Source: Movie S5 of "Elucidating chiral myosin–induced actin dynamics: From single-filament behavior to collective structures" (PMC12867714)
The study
The authors fix the motor domain of Chara corallina myosin XI (CcXI MD, a fast plant myosin) on a coverslip and film purified chicken skeletal muscle actin filaments moving over it with ATP, in vitro without cells, at different filament densities.

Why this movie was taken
It is the densest of three "Bausch condition" tests. 24 µM unlabelled actin plus a small fraction of fluorescent filaments bound the surface without ATP, unbound filaments were washed out, then ATP was perfused in (surface density about 75 filaments/µm², near saturation). Bright signal is labelled actin only; most filaments are invisible. Single greyscale panel after a title card. To limit photobleaching, clips come from different fields of one chamber, so cuts change place as well as time: 40–72, 1,010–1,080, 1,990–2,090, 2,190–2,250 and 2,360–2,400 s after ATP. The printed clock is the recording clock; its offset from ATP addition is not stated. Played at 10× speed; scale bar 10 µm.

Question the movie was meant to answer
At this very high density, how are the moving filaments organised at each time and place, and does that organisation change?

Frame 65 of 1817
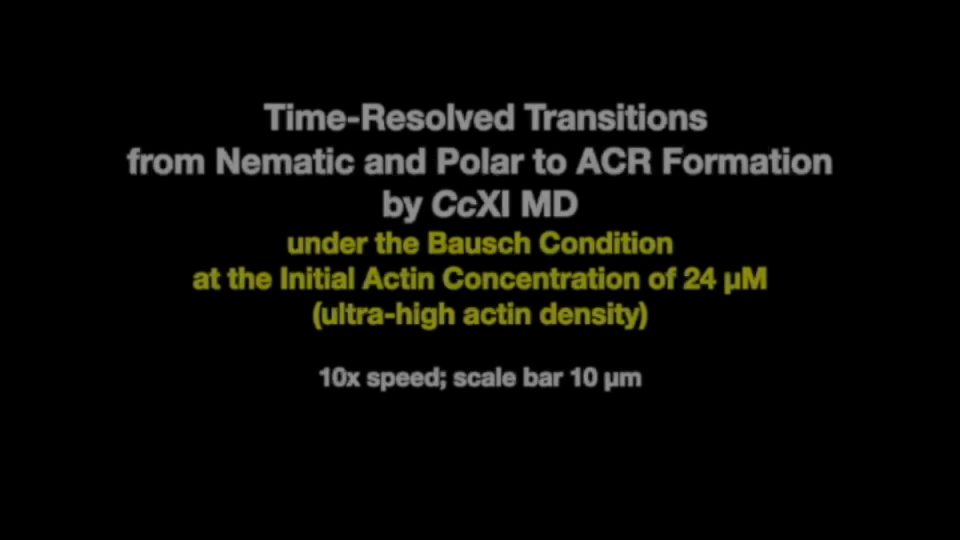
Surface-bound Chara myosin XI motor domains are the engines here, and chicken skeletal actin filaments are their cargo. In the alga, this myosin walks along fixed actin cables and drives very fast cytoplasmic streaming. The assay inverts that geometry: the motors are anchored, and each ATP-driven stroke pushes a filament along its own axis. Myosin XI steps toward the barbed end, so each filament should glide with its pointed end leading.

At about 75 filaments/µm², filaments can hardly move without meeting neighbours. In other gliding assays, repeated collisions bring filaments into alignment, either nematic (a shared axis, with travel both ways) or polar (a shared axis and direction). The title announces a change from nematic and polar order to "ACR", which it does not spell out; probably this means actin chiral rings, in which filaments circulate with a consistent handedness. Only the few labelled filaments will be seen, so they act as tracers for an invisible crowd. Because the clips come from different fields, they can show the order present at each time but cannot follow one patch throughout.

So far only the title card is on screen, with no filaments, so the starting organisation and motion remain unknown.

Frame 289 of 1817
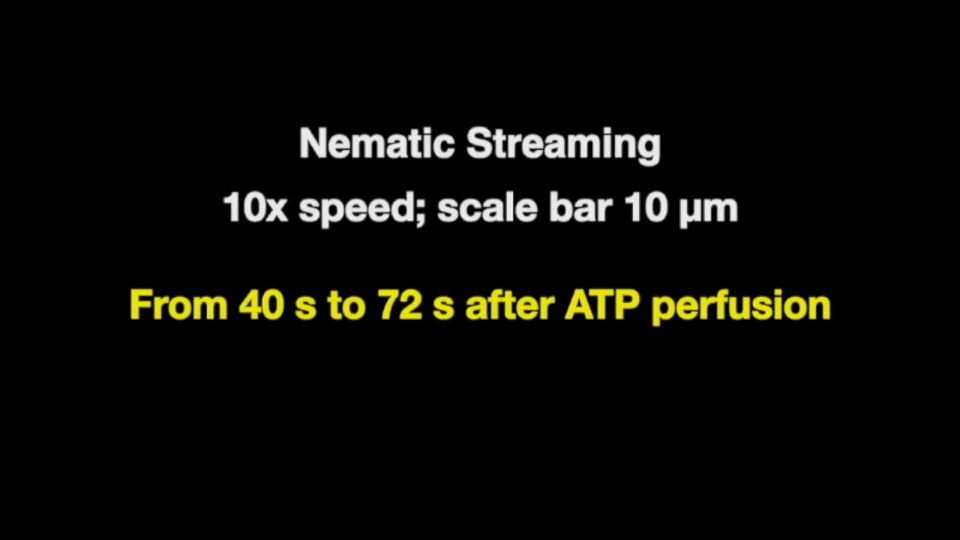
No filaments have appeared yet, so the actin's order and motion are still unseen; the new card only gives the authors' reading of the first clip, "nematic streaming" 40–72 s after ATP.

That reading is plausible. Without ATP, myosin heads hold actin in rigor, and the filaments probably landed with their polarities mixed. ATP lets the heads detach and cycle, so the filaments glide. The bare motor domain used here keeps only a short lever arm: it moves actin at about 4.7 µm/s in other work, against 16–24 µm/s for full-length Chara corallina myosin XI (PMC8872768). Even so, 40 s could allow a filament 100–200 µm of travel and a great many collisions at this density. Glancing contacts can rotate filaments onto a shared axis without reversing their polarity, which would leave neighbours travelling both ways along the same lane.

The test will be whether labelled filaments pass each other in opposite directions; one-way traffic would instead indicate polar order.

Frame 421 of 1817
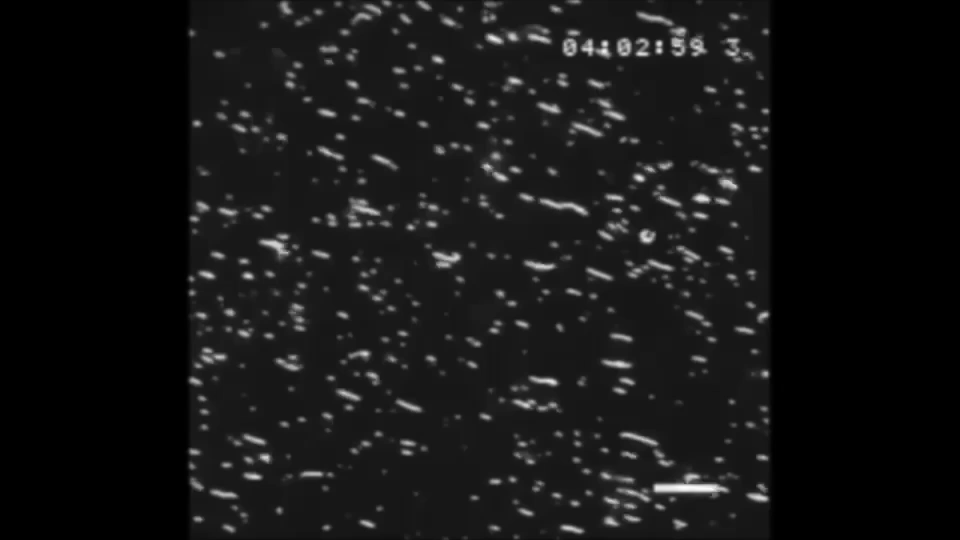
The myosin-driven actin is already aligned and, unexpectedly for a field titled nematic, almost all of it is travelling the same way. Across a field roughly 90 µm wide, most labelled filaments lie near one common axis, which turns by only about 5° over 29 s. Followed over steps of about 1.1 s, they glide along that axis at about 2.1 µm/s. Matched filaments heading one way outnumber those heading the other by about 25 to 1, and both groups move at the same speed. A stuck ring holds still, so neither stage drift nor flow carries the pattern; the motors do.

The few counter-movers occur throughout the field, without a lane of their own, so some two-way traffic on a shared axis does exist. If the labelled filaments sample the invisible crowd fairly, however, this patch is already strongly polar. Steric contact with neighbours probably holds the axis, and early flow during ATP perfusion could have helped select both axis and direction.

The speed is below the bare motor domain's usual value, perhaps because packed neighbours obstruct one another. Most tracers are about 1–3 µm long, and a rare long one ripples, suggesting sideways buckling under uneven drive.

The stuck ring, about 2 µm across, is probably a filament curled on itself; it is no evidence of collective ring order.

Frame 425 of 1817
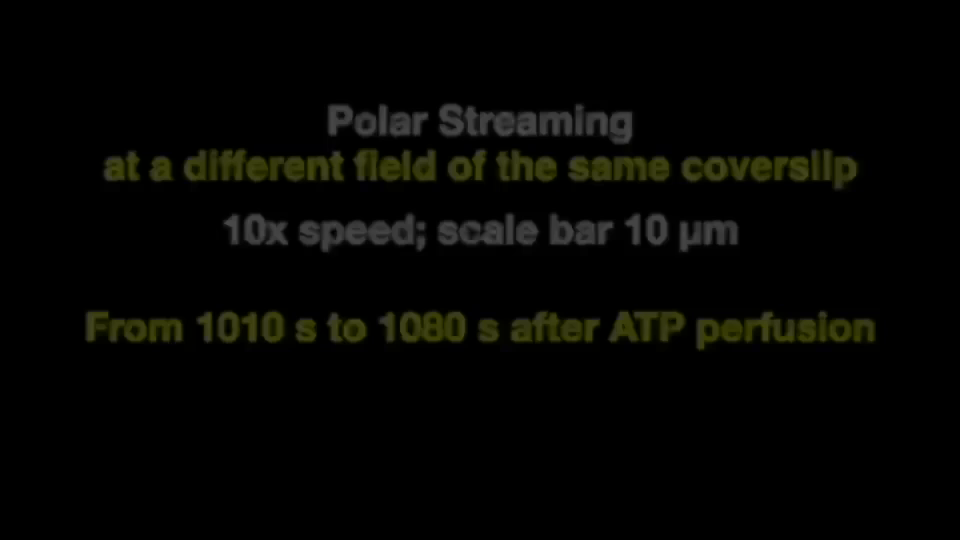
The actin is out of view at this cut, so no change in its order has been seen. The card places the next clip in another field, 1,010–1,080 s after ATP, and gives the authors' reading as "polar streaming". Since the first field's labelled filaments already moved mostly one way, the question is whether any counter-moving minority is left and whether the stream has taken a new shape.

About 940 s go unfilmed between clips, long enough for gliding filaments to collide enormously often. A filament cannot swap its ends, so a mixed-polarity lane can become one-way only if filaments turn around, sort into separate streams or leave the surface. Probably a small collision bias does the work: filaments travelling together stay in contact and reinforce each other's heading, while those meeting the stream head-on are more often deflected until they join it.

The change of field leaves another explanation: this patch may have been polar from early on. Labelled filaments all advancing the same way would support polar order here, but could not show when it arose.

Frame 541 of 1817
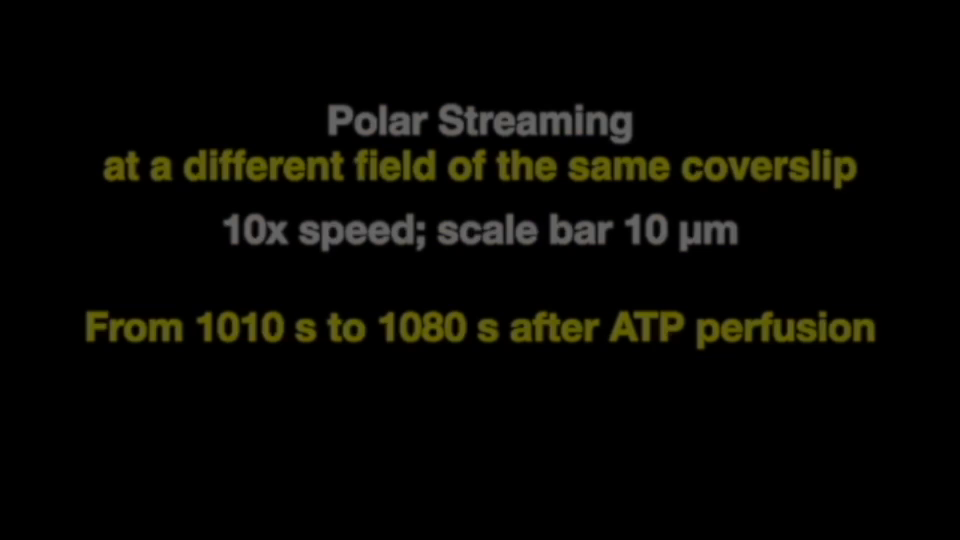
The actin stays out of view behind the title card for this whole interval, so nothing is added about its order or motion, and polar streaming at 1,010–1,080 s remains the authors' reading.

The coming clip can also test whether the motors are still well fuelled. By about 17 minutes a surface this crowded with fast myosin heads has probably used up some ATP and built up ADP, which in other gliding assays slows filaments by keeping heads bound for longer. If the labelled filaments are still replaced within a few seconds, the motors are cycling well and any new order is being actively maintained. If they barely move, a shared axis could simply be an earlier pattern held in place by bound heads.

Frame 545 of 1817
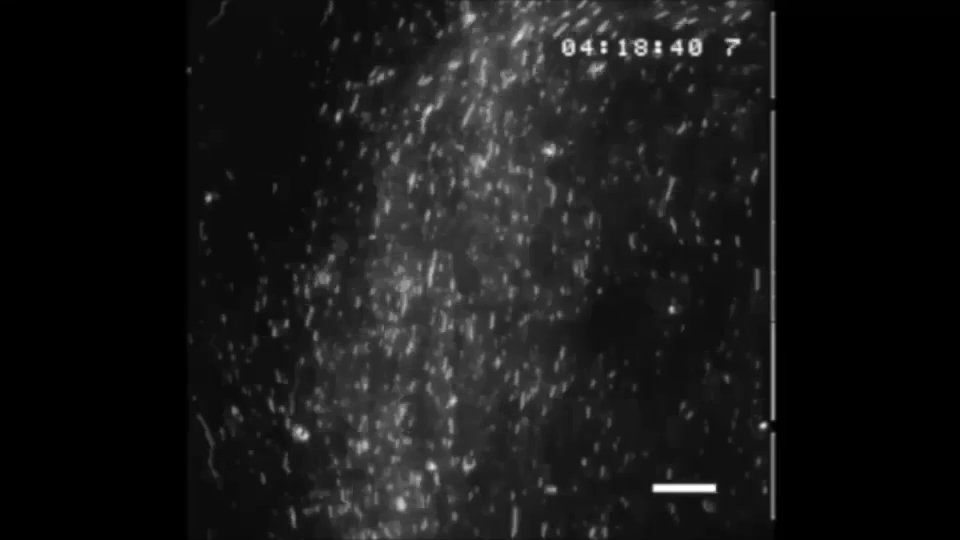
The actin in this second field is gathered into a broad stream whose axis bends. Labelled filaments are crowded in a band roughly 40 µm wide, flanked by sparser ground. Most lie along the band, and their axis swings by several tens of degrees as it curves at one end; the first field's axis was more uniform. Such smooth turning suggests that neighbours steer one another locally, since an axis set only by perfusion flow would probably be straighter.

The crowding could come from filaments being deflected into the stream and retained there, as in polar flocks in other gliding assays. Uneven landing, uneven illumination or local loss of filaments could also produce it, because the tracers do not measure the unlabelled crowd directly.

A single view cannot show which way the filaments travel or whether the motors are still cycling quickly, so polar order remains untested.

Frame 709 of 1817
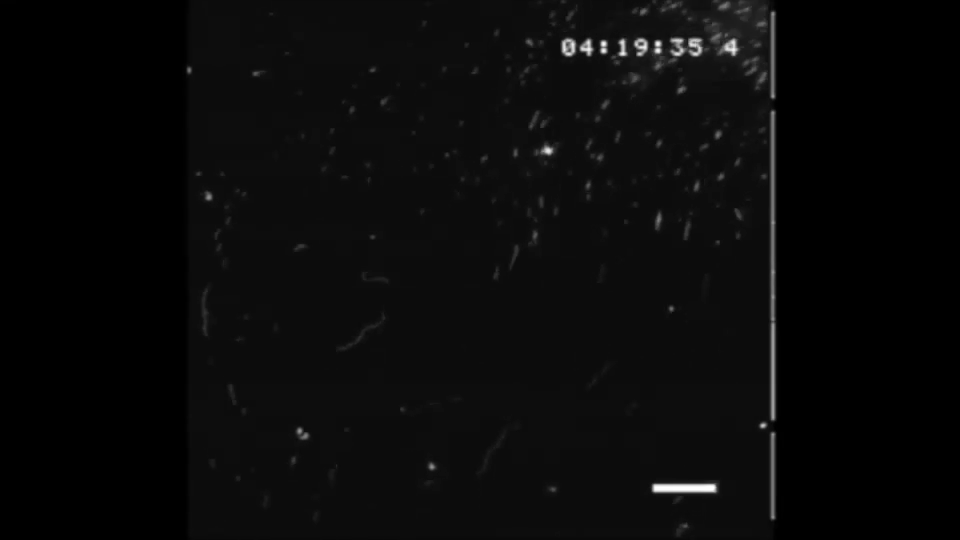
The actin stream is travelling as a body: its dense part clears most of the field, leaving toward the end where the band bends. For the first 20 s or so it still spans the field. Its rear then enters at the opposite end and follows the curve. Stuck bright spots stay in place and visible, arguing against stage drift, focus loss or bleaching, and detachment should not produce a travelling edge.

Labelled filaments inside the band advance along its axis at about 3.2–3.4 µm/s, nearly all the same way, and hardly any counter-movers can be matched. This is polar motion at the level of individual filaments as well as the edge. Their heading swings clockwise as displayed, by about 25° as they cross the field, so the stream's curve is very gentle, with a radius probably well over 100 µm.

The motors are therefore cycling well about 17 minutes after ATP. The speed approaches the 4.7 µm/s reported for this bare motor domain (PMC8872768) and exceeds the 2.1 µm/s of the first field, so fuel loss is not limiting it.

The earlier suggestions of uneven illumination or landing no longer explain the band. In its wake, sparse filaments, some long and wavy, point more variably, consistent with alignment depending on crowding.

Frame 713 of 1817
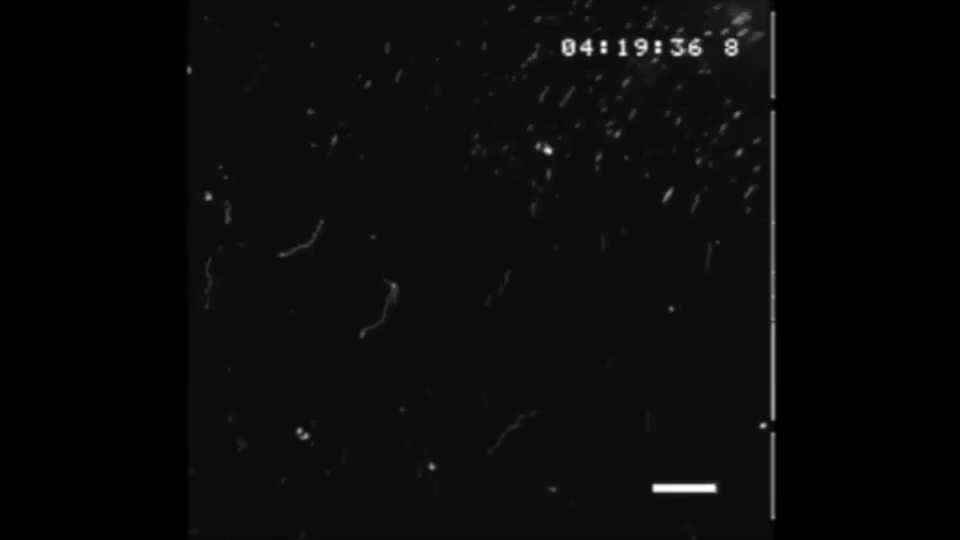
The myosin heads now show one-way transport filament by filament at the rear of the stream. Over this 1.4 s, several labelled filaments there can be matched between views, and each has advanced about 4–5 µm toward the bend while bright stuck spots stayed put. That is a little over 3 µm/s, much the same as the retreating rear edge, so the edge probably recedes because the filaments themselves glide away. I can match no clear counter-mover within the stream, which strengthens the case for polar order, although not every tracer can be paired.

Some long filaments in the sparse wake slide the same general way at about 3 µm/s, but a shorter one lying across their path moves sideways and slightly back, so the wake is less ordered than the crowd. Similar speeds in sparse and dense areas suggest the pace is set by the motor: in a sparse field filmed for the same study, filaments glide at about 3.2 µm/s without any crowd.

One bright filament at the rear tilts as it moves into the curve, and a wake filament's leading end hooks sideways. Its front probably bends easily as new heads pull it, so small deflections can steer the whole filament.

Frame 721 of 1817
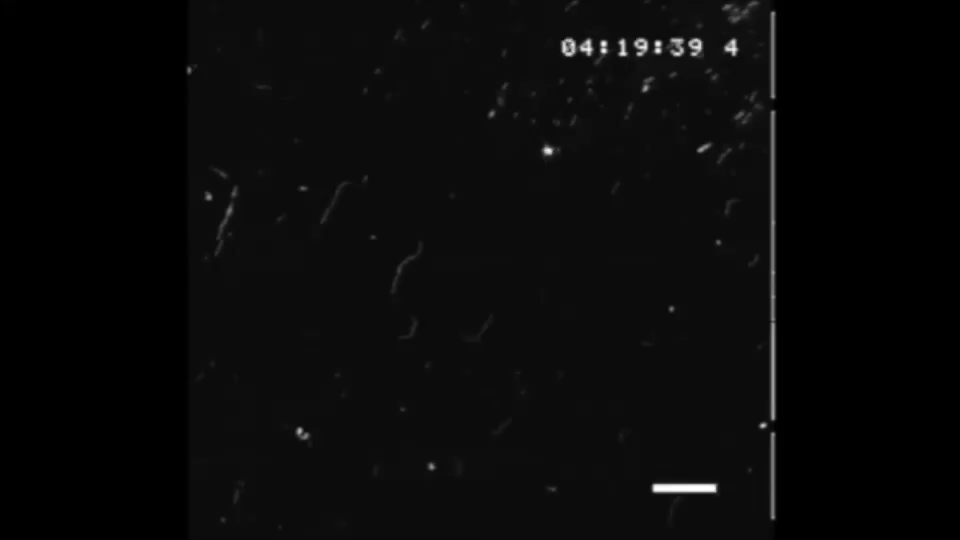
The rear of the stream is steering its members through the curve one after another. Three labelled filaments, one behind the next, each advance about 9 µm in 2.6 s (roughly 3.5 µm/s), and their axes turn the same way, toward the bend. The bright one at the edge turns by about 30°, and the hindmost hooks its front end sideways. Since few labelled neighbours surround them, unseen filaments probably guide the turn. An intrinsic curvature in motor-driven gliding is another possibility.

Directions are mixed in the sparse wake. Two long filaments still follow the stream, but a shorter filament with a fainter companion slides the opposite way at about 2.7 µm/s. The strand that was crossing one long filament separates from it backward, its front curving clockwise as displayed. One-way traffic in the crowd beside two-way traffic outside fits polar order that depends on density, with motors running at similar speed in both.

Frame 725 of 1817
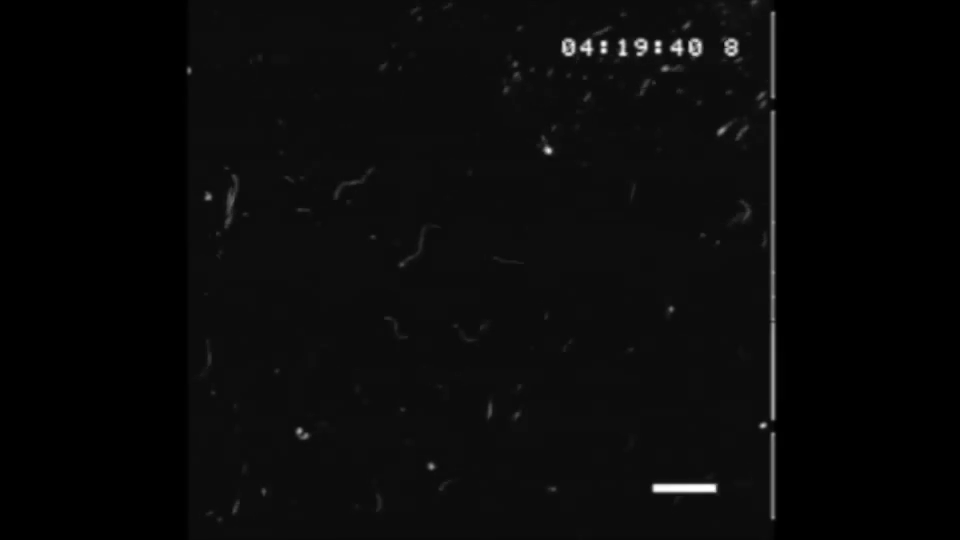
The myosin heads are still driving every filament along its own axis, and filaments outside the crowd are now turning sharply. Two long wake filaments each advance about 4 µm in 1.4 s, and their rear portions pass through the bends their fronts made earlier. The leading end apparently sets the path, while heads along the shaft keep the rest on it.

A short counter-mover swings its front from sideways to up the stream's direction, then sideways again, and its neighbour makes a similar but less clear turn. Such turns could convert opposing traffic into one-way flow. Behind the stream, the filament that had hooked sideways now appears curled back on itself, though an overlapping filament could contribute to the arc.

These three strongest turns begin clockwise as displayed, which makes intrinsic motor-driven curvature a stronger possibility than before. Unseen neighbours could still deflect them, and the long filaments bend both ways, so a consistent handedness is unproven. The stream's rear continues on at roughly 3 µm/s.

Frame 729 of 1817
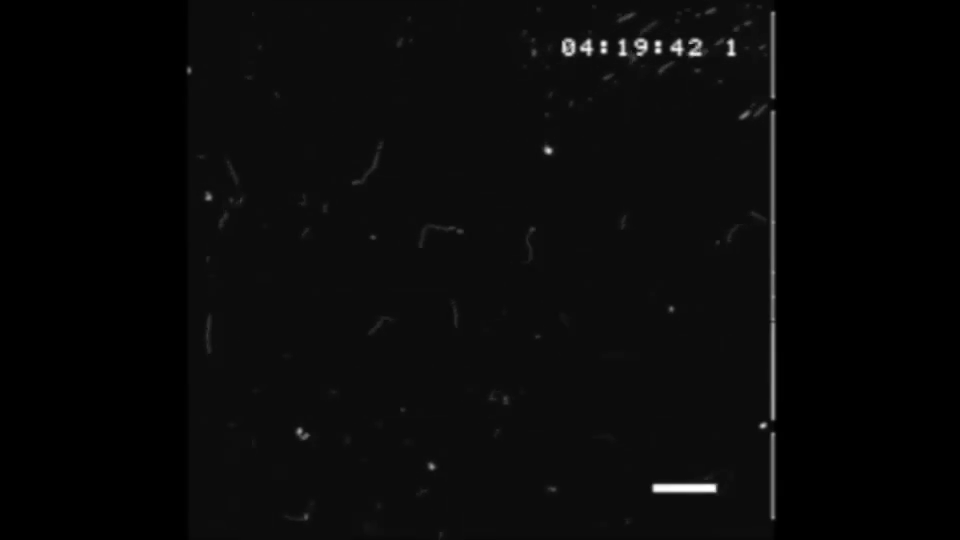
The myosin heads keep propelling filaments at about 3.5 µm/s, and the turns outside the crowd are of mixed handedness in this 1.3 s. One long wake filament swings its front anticlockwise as displayed, while the other bends clockwise. A third, ahead of them, appears to make a roughly 90° anticlockwise turn, its tail just clearing the corner. The short counter-mover now bends anticlockwise too, but its neighbour continues clockwise. Thermal bending of the free tip between heads, or contact with unseen neighbours, probably causes such swings.

So few turns in so short a time do not exclude an intrinsic bias beneath them. In a sparse field filmed for the same study, more than nine in ten followed filaments curve clockwise as displayed, with a radius of about 3 µm, so this motor does steer actin one way and the anticlockwise turns are probably excursions.

The apparently curled filament was probably two overlapping ones: the arc has separated into a curved piece heading back down the stream and a straighter one moving away, although breakage cannot be excluded.

By contrast, the bright pair at the stream's rear advances about 4.5 µm side by side and stays parallel, consistent with crowding suppressing such individual wandering.

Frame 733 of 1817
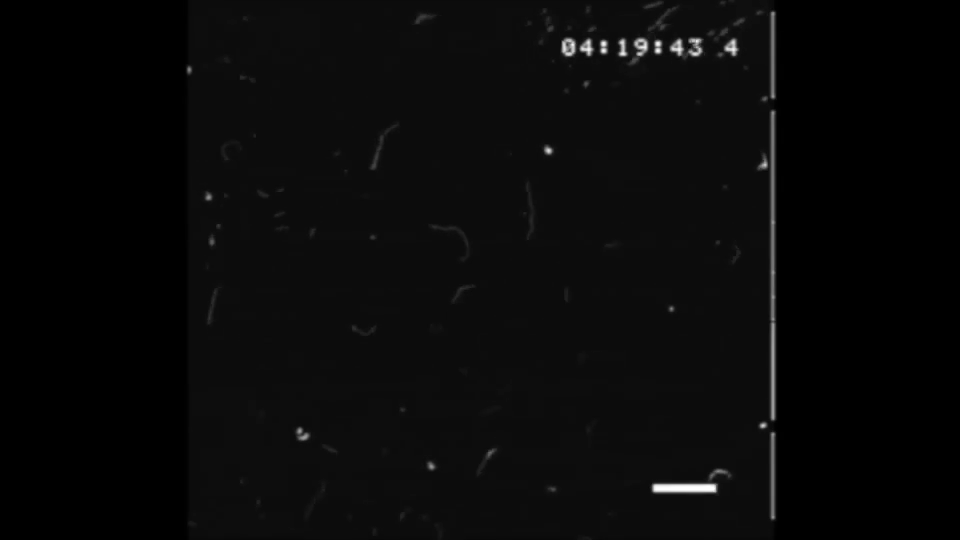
The myosin heads still push wake filaments along their own paths, about 3.5–5 µm in 1.3 s, and the sharpest matched turns are now clockwise as displayed. The long filament that was already bending clockwise completes a U-turn, its front now pointing back down the stream while its rear clears the old corner. The other long one, which had swung anticlockwise, now bends clockwise; so does the short counter-mover. Its neighbour continues clockwise and has turned through roughly 180° since it was sliding back, so it now heads up the stream's direction.

A motor-driven clockwise bias with random swings on top fits these turns, perhaps arising because each stroke also pushes the filament's leading segment slightly sideways. It would also give an isolated counter-mover a way to reverse without any collision. A third long filament runs nearly straight, so the bias is not uniform here, and no filament has been followed around a full circle.

The bright pair has almost left with the stream's rear. A filament that turns back leaves its companions, so in the crowd, neighbours probably have to suppress such turning for polar flow to persist.

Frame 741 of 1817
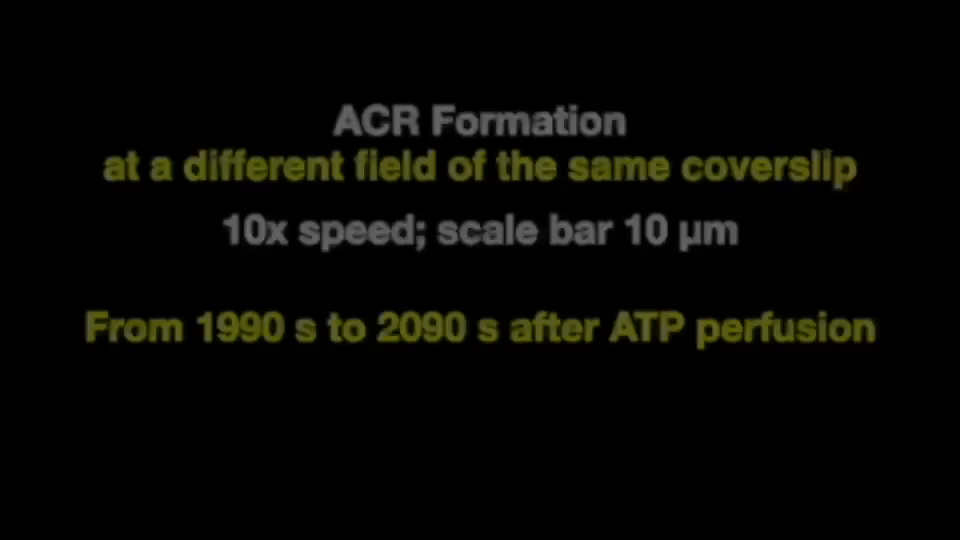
The myosin heads are still gliding filaments along their own paths at about 3-4 µm/s, and the clockwise bias, as displayed, grows stronger in the last 1.4 s of this clip. The filament that made the U-turn keeps curling the same way and is now well past 180°, around an arc roughly 4 µm across. The nearly straight filament my last note used as a counterexample has hooked its front clockwise, and a filament at the field's edge probably made a similar near-right-angle turn. One long filament swings back anticlockwise, so the bias is still overlaid with random steering.

The actin is then hidden by a card giving the authors' next reading, "ACR formation", in another field at 1,990–2,090 s. If a weak turning bias is shared by all filaments, crowding that keeps neighbours parallel could probably bend a stream into a rotating ring. Rings turning mostly one way would support that; mixed handedness would favour chance collisions.

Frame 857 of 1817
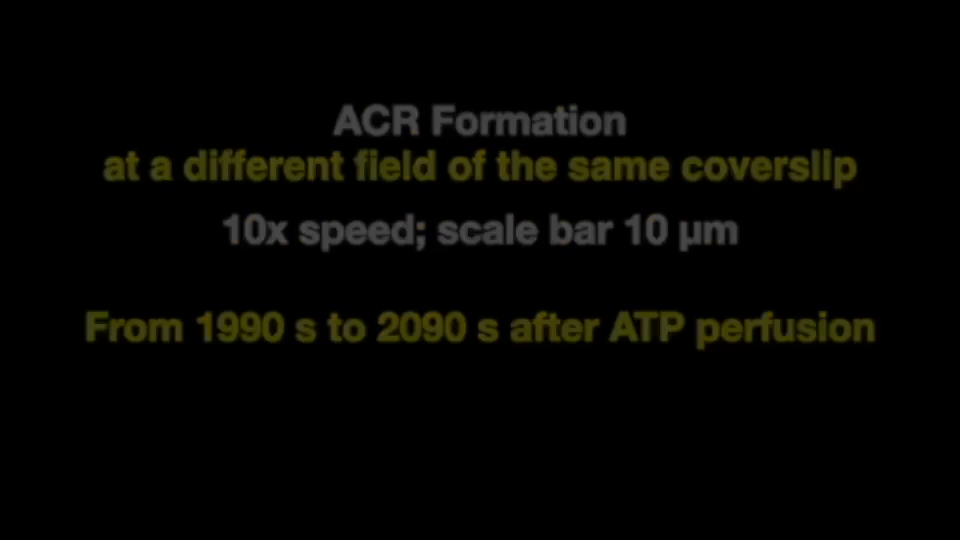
The actin stays out of view behind the card for this whole interval, so nothing is added about its order or motion, and "ACR formation" at 1,990–2,090 s remains the authors' reading of another field.

The coming clip is long enough to test it. If the myosin heads still drive filaments at about 3 µm/s, a filament would circle a ring 20 µm across in roughly 20 s, several times within 100 s. Ring size should also be informative. The lone filament that curled past 180° followed an arc only about 4 µm across, so much wider rings would suggest that crowded neighbours limit each other's turning while a shared bias still bends the whole stream. Small rings of one or a few filaments would need no collective steering. In this movie the clockwise bias so far rests on only a handful of wake filaments and the gentle clockwise curve of the stream, so rings turning anticlockwise would count against it.

